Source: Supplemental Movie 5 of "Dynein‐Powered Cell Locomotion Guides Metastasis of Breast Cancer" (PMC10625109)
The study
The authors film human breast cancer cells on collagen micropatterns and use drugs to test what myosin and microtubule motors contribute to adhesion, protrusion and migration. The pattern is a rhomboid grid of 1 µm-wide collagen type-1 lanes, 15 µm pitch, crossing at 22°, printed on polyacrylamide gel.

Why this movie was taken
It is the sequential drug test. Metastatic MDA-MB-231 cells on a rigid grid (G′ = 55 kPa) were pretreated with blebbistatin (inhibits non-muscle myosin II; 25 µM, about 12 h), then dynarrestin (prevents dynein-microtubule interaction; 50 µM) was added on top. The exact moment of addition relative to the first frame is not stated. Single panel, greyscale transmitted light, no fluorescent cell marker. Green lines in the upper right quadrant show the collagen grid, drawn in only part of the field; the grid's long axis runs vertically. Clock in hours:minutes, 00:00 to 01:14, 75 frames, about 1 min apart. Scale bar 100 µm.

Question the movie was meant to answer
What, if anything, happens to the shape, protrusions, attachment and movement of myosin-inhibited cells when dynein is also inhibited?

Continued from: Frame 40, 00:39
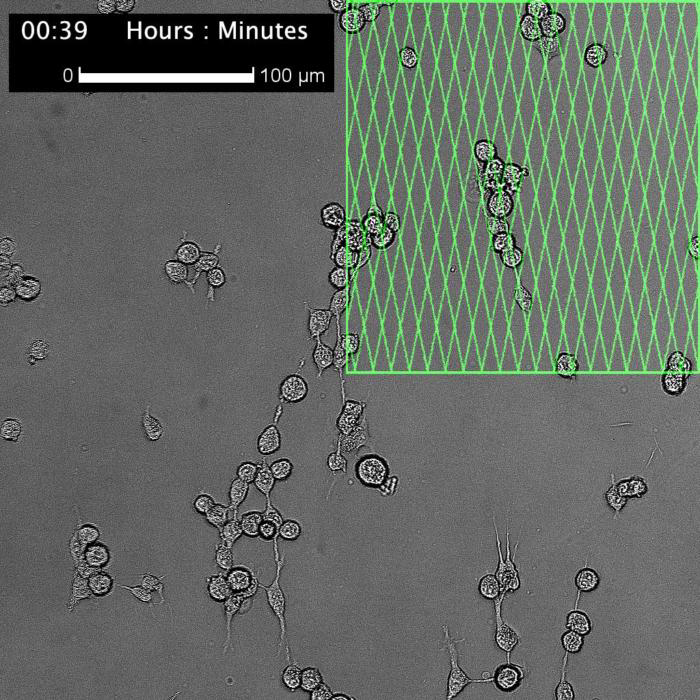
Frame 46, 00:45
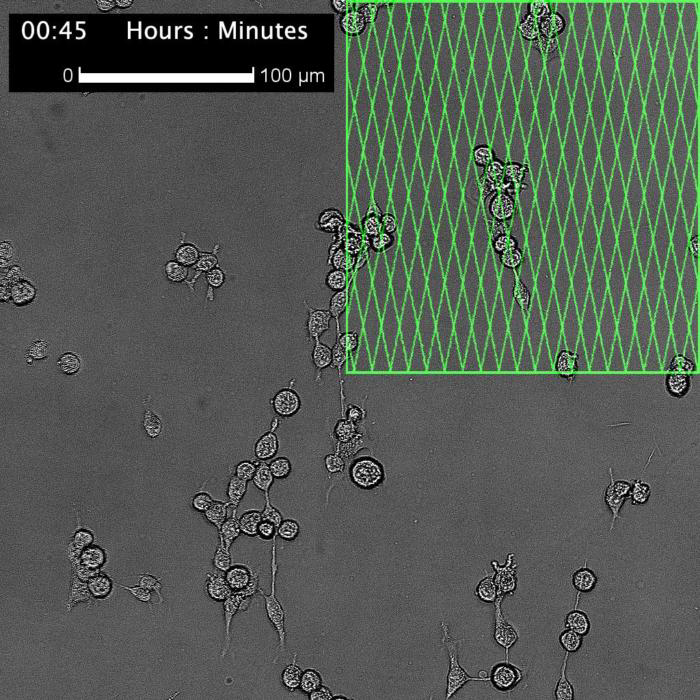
The doubly inhibited cells now lose another long-lasting set of anchors: the upper processes of the star-shaped cluster, which had stayed long for more than 40 minutes. They remain long until 00:42, then shorten over the next three minutes by about 20 µm to thick, knobbed, curled stubs. The body that bears them shifts only 2-3 µm, so the cell below and its tethers probably still restrain it. As with the earlier releases, the tips probably lost adhesion and membrane tension gathered the slack, while a stiffer core, perhaps microtubules, curled.

The large multi-branched cell has absorbed its folded process and is smooth and round, without polarity. In the left network the large top cell slides about 9 µm toward its partner, while the spindle at the other end shifts roughly 7 µm outward, probably drawn by a surviving anchor.

On the right, the elongated round cell pinches into two blebbing bodies joined by a narrow neck, which looks like cytokinesis; a round cell above the large multi-branched cell pinches into unequal lobes in the same minutes. Blebbistatin-type inhibition suppresses furrowing in other human cells (PMC5673306), so some myosin activity may remain here. The spread cell under the dividing one lengthens its lower process by about 7 µm with nothing there to pull it, so this is probably new protrusion.

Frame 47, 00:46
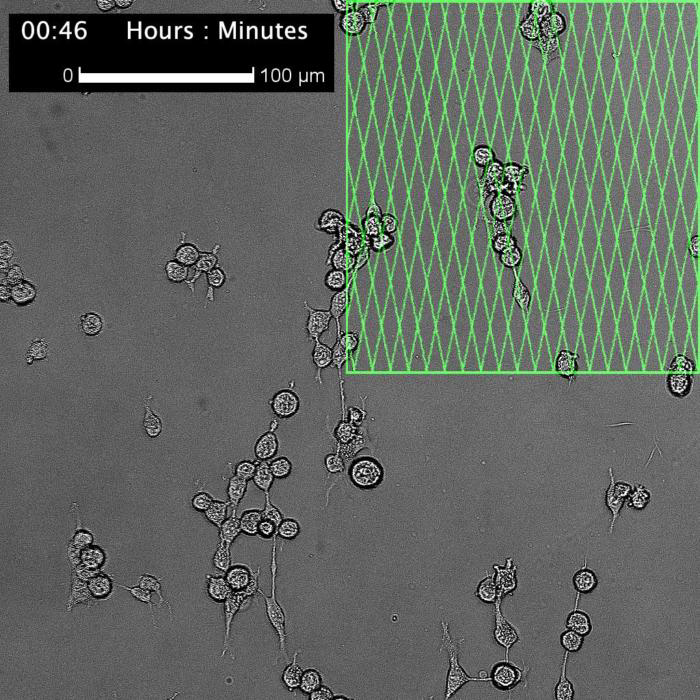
The doubly inhibited cells remain mostly held in place this minute, with shape loss confined to cells that have already lost anchors. In the star-shaped cluster, the curled stubs left by the upper processes pull in another 2-3 µm and become blunter while the body stays put. The freed membrane is probably being absorbed slowly under cortical tension, as happened earlier in the large multi-branched cell.

On the right, the outer of the two bodies made by the apparent division swings about 3 µm away, but a narrow neck still seems to join it to its sister, so separation is incomplete. The spread cell beside them keeps thin processes at both ends, which had already been growing at steadier focus. Focus sharpens slightly in this frame, so I would not read the fine processes now clearer on other cells as new protrusions.

The chain in the marked grid and the left network hold. One loose round cell travels about 26 µm obliquely, without a protrusion, while its neighbour barely moves, so it is probably drifting.

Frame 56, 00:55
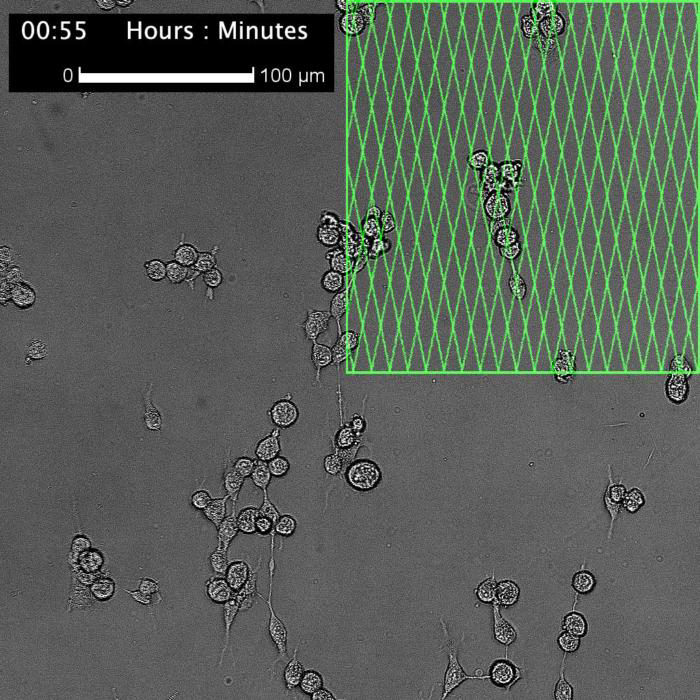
The doubly inhibited cells keep rounding and drawing together at a slow pace, but a few begin to rebuild processes. The upper cell of the star-shaped cluster rounds and loses most of its curled stubs within about three minutes, ending roughly 9 µm lower beside its neighbour. Its last grip has probably failed, so membrane and cortical tension, with any residual myosin activity, can make it spherical.

In the marked grid, the chain gradually slips again: the lowest spindle cell withdraws its tail and rises about 5 µm with the rounded pair. In the left network, the top cell sinks about 6 µm while the far spindle slides another 10 µm outward toward cells at the lower edge, probably pulled by a surviving anchor, although slow migration remains possible.

The isolated cell left of the grid, compact at 00:24, now extends a clear upper process of about 13 µm, and its body edges about 3 µm the same way. The spread cell on the right also lengthens its lower process by about 5 µm. Neither is pulled by a visible neighbour, so protrusion is likely. At the grid's lower border, a cell that had been round and smooth becomes ragged and blebbed.

A loose cell drifts nearly 50 µm into the upper-left group by 00:49, then stays, suggesting that contact holds it.

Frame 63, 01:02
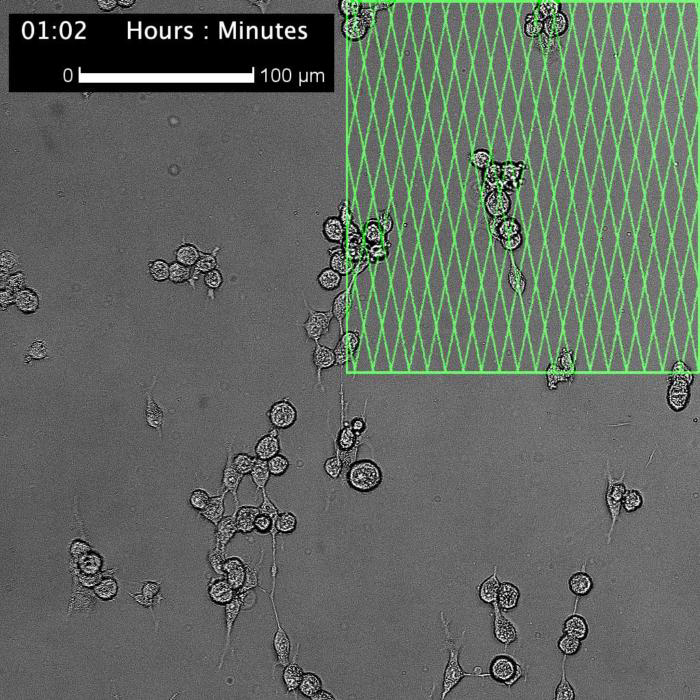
The doubly inhibited cells are now in slow creep rather than abrupt release, and those that keep a grip show where tension still runs. In the left network, the far spindle slides gradually another 9 µm outward until it abuts the cell at the lower edge, while its thin upper link lengthens and stays nearly straight. The network behind it hardly moves, so the spindle is probably being drawn by its outer attachment against a compliant tether. Slow crawling is still possible, but I see no broad leading protrusion.

In the marked grid, the rounded pair and the lowest spindle rise about 4 µm together toward a nearly stationary large round cell, keeping their link. At the grid's lower border, the single cell that was round until about 00:45 opens into two bleb-edged lobes. Only one outline was there before, so a division, perhaps with a weak furrow, is likelier than two cells separating; simple blebbing remains possible.

Regrowth continues on a small scale. The isolated spindle left of the grid keeps its upper process and starts a lower one, and cells beside the grid's left edge carry longer thin spikes. The branched cell at the lower edge stays spread, so some collagen adhesions persist after an hour of filming.

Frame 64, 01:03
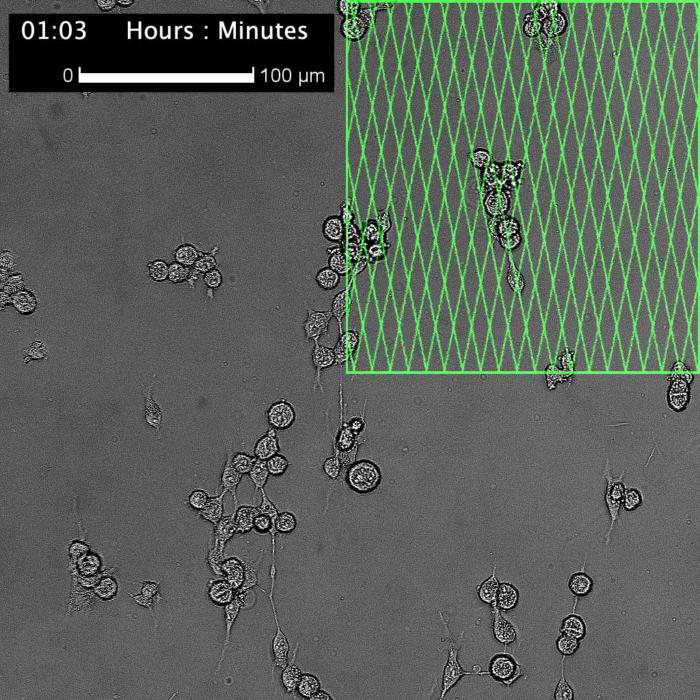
The doubly inhibited cells are essentially static over this minute. Nearly every body and strand shifts together by about half a micrometre, which is stage drift rather than migration or retraction. The chain in the marked grid keeps its spacing, its lowest spindle still joined by a straight link to the rounded pair. In the left network, the far spindle keeps its long, straight tether, and the branched cell at the lower edge keeps its processes. The two-lobed cell at the grid's lower border stays open, without clear further separation.

The surviving links and collagen adhesions are therefore probably close to balancing the remaining membrane and cortical tension, so any creep is too slow to resolve in one minute. The thin processes that a few cells rebuilt over the previous ten minutes or so are still there but do not visibly lengthen: spread area remains mostly lost, and recovery is confined to these cells.

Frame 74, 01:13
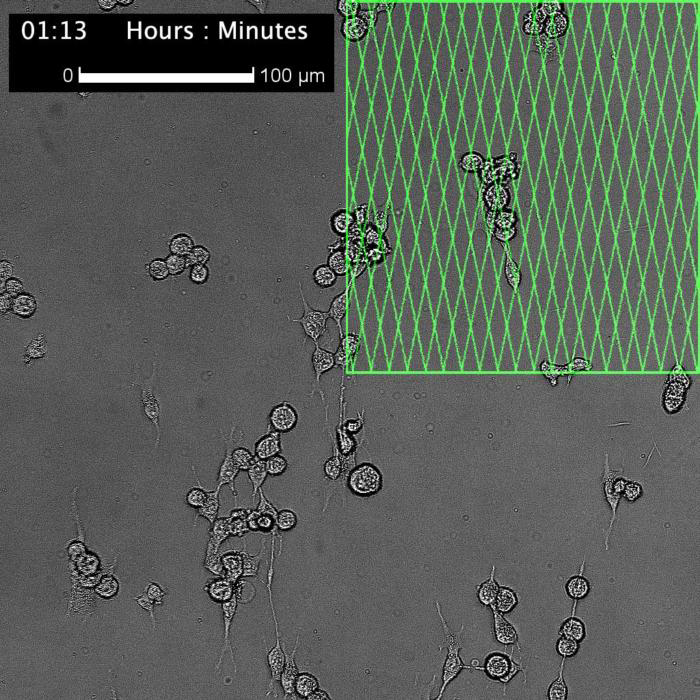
The doubly inhibited cells now diverge: some finish rounding, while a few that kept their grip extend again. The small group at the left, mostly between 01:07 and 01:09, loses its spiky processes and becomes a cluster of smooth spheres, probably through final adhesion failure under cortical tension.

The isolated spindle to the left of the grid instead lengthens at both ends, its lower process by about 10 µm, while its body edges a few micrometres toward the upper process. No visible neighbour could pull it, so actin- or microtubule-driven protrusion, with slow crawling, is likely. Spikes also lengthen on cells beside the grid's left edge and on the spread cell at the right. Thin-process length across the field is roughly double its low point of about 00:50-00:55, and focus is similar, so this regrowth is real, though small against what was lost.

In the marked grid, the large round cell and rounded pair rise 4-5 µm but the lowest spindle only about 2 µm, stretching its link, so it still resists. The two-lobed cell at the lower border opens gradually from about 16 to 29 µm wide while staying bridged, as a dividing cell would, though completion is not seen.

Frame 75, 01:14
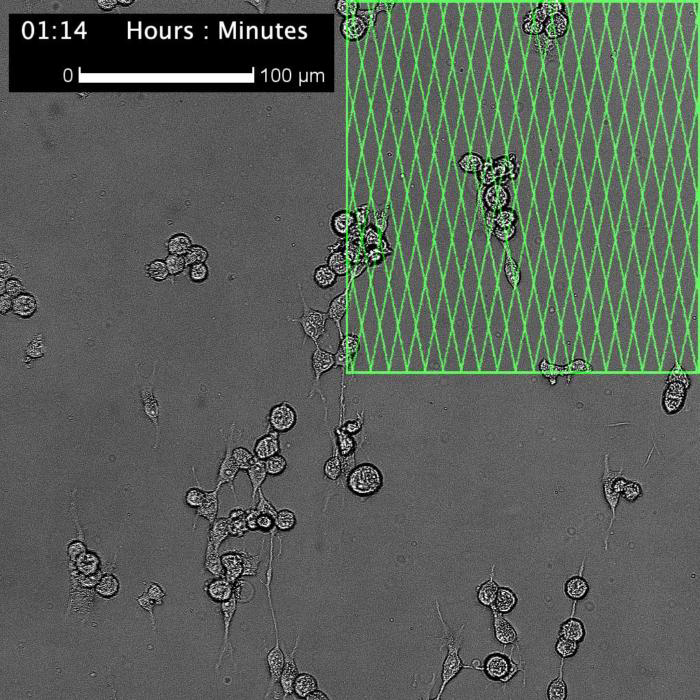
The doubly inhibited cells barely change in this last minute. Most bodies and strands move together by well under 1 µm, which is stage drift, so remaining grips and links are probably still close to balancing membrane and cortical tension. The five-cell group of smooth spheres left of the grid keeps its arrangement. Its outermost cell has a slightly more ragged edge, possibly small blebs or ruffles, but one frame with a small focus change cannot establish renewed protrusion. The isolated spindle keeps its longer processes without clear further extension, and the other regrown processes persist.

Over the movie, myosin-inhibited cells that began branched largely lost anchorage, rounded and clustered; several detached whole and floated off, and there was little directed migration. That fits dynein supporting protrusion and adhesion when myosin is inhibited, and the study's blebbistatin-only film at the same stiffness shows no such collapse. Without a vehicle addition or a known addition time, however, this movie alone cannot prove dynein is the cause. Surviving spindles and late regrowth show that the loss is incomplete.

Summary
MDA-MB-231 cells hold their shape by gripping narrow collagen lanes while cortical tension pulls inward. Myosin II normally supplies much of that tension, and dynein can support processes through microtubules. At 00:00 the myosin-inhibited cells are mostly branched, with long processes along the grid. By 00:02 processes shorten across the field, and by 00:24 cell-covered area has fallen by roughly half. Footholds fail one by one, and surviving links pull cell bodies together. Around 00:17-00:20 a cluster in the marked grid breaks loose and swings down to the chain below, probably by flow plus some recoil.

Loss then slows but continues. The large multi-branched cell's last long process lets go at 00:36-00:37, and the star-shaped cluster's upper processes retract at 00:42-00:45. Several cells that were star-shaped at the start round up, stay put, then detach whole and float away (about 00:12, 00:33, 00:39). From about 00:40 a few cells regrow thin processes: the isolated spindle left of the grid is compact at 00:24, extends an upper process by 00:55 and both ends by 01:14. Thin-process length roughly doubles from its low near 00:50-00:55, but remains far below the start.

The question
Largely yes for what happens, only partly for why. Under double inhibition, branched cells lose most processes, round up, and detach locally or completely; most displacement is towing, recoil or drift rather than directed migration. Tiny cell-free specks move with the loose cells, so flow carries them. Frames 00:00, 00:13 and 00:24 show the main collapse; 00:33, 00:36-00:37, 00:39 and 00:42-00:45 show late failures; 00:55 and 01:14 show renewed processes. In the study's blebbistatin-only film at the same stiffness, cells become more branched over hours and show no such collapse, and in its dynarrestin-only film the tracked cell on the rigid grid stays spread and migrates. This supports the view that dynein sustains protrusion and adhesion when myosin II is inhibited. It does not prove it: the movie has no vehicle addition, the addition time is unknown, and neither motor's activity nor adhesion is measured. Dynarrestin also binds the signalling protein PTPIP51 (PMC6510450). Residual myosin activity, medium disturbance or toxicity remain possible.

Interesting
1. Some rounded cells re-extend, and one may crawl. Besides the isolated spindle, whose body edges along with its upper process, a cell at the right is compact at 00:24 but bears opposed processes at 00:46 and 01:14. This could mean recovery, waning drug action or dynein-independent protrusion. I am fairly sure of the elongation, unsure of the cause. Replenish dynarrestin, or image actin and microtubules during re-extension.

2. At least two round cells elongate and pinch into two lobes (at the right and above the large cell, about 00:35-00:45), and a third at the grid's lower border opens into bridged lobes by 01:14. They look like divisions, so part of the round population is probably mitotic. Blebbistatin-type inhibition suppresses furrowing in other human cells (PMC5673306), so myosin may not be fully blocked here. Completion is not shown. Label chromosomes, and measure myosin light chain and traction.

3. The large cell's freed process drops from about 60 to 40 µm and folds at 00:37-00:39 rather than shortening smoothly. A stiff core, perhaps bundled microtubules, may buckle as membrane tension draws it in. I am confident of the folding, but the core is a guess. Label tubulin, and compare with nocodazole.

4. Thin links between cells outlast many collagen grips and seem to gather cells into clusters. They could be adhesive contacts, membrane tethers or unfinished cytokinetic bridges. I am fairly sure some carry load, because cells move together and links straighten. Cut them by laser and measure recoil.

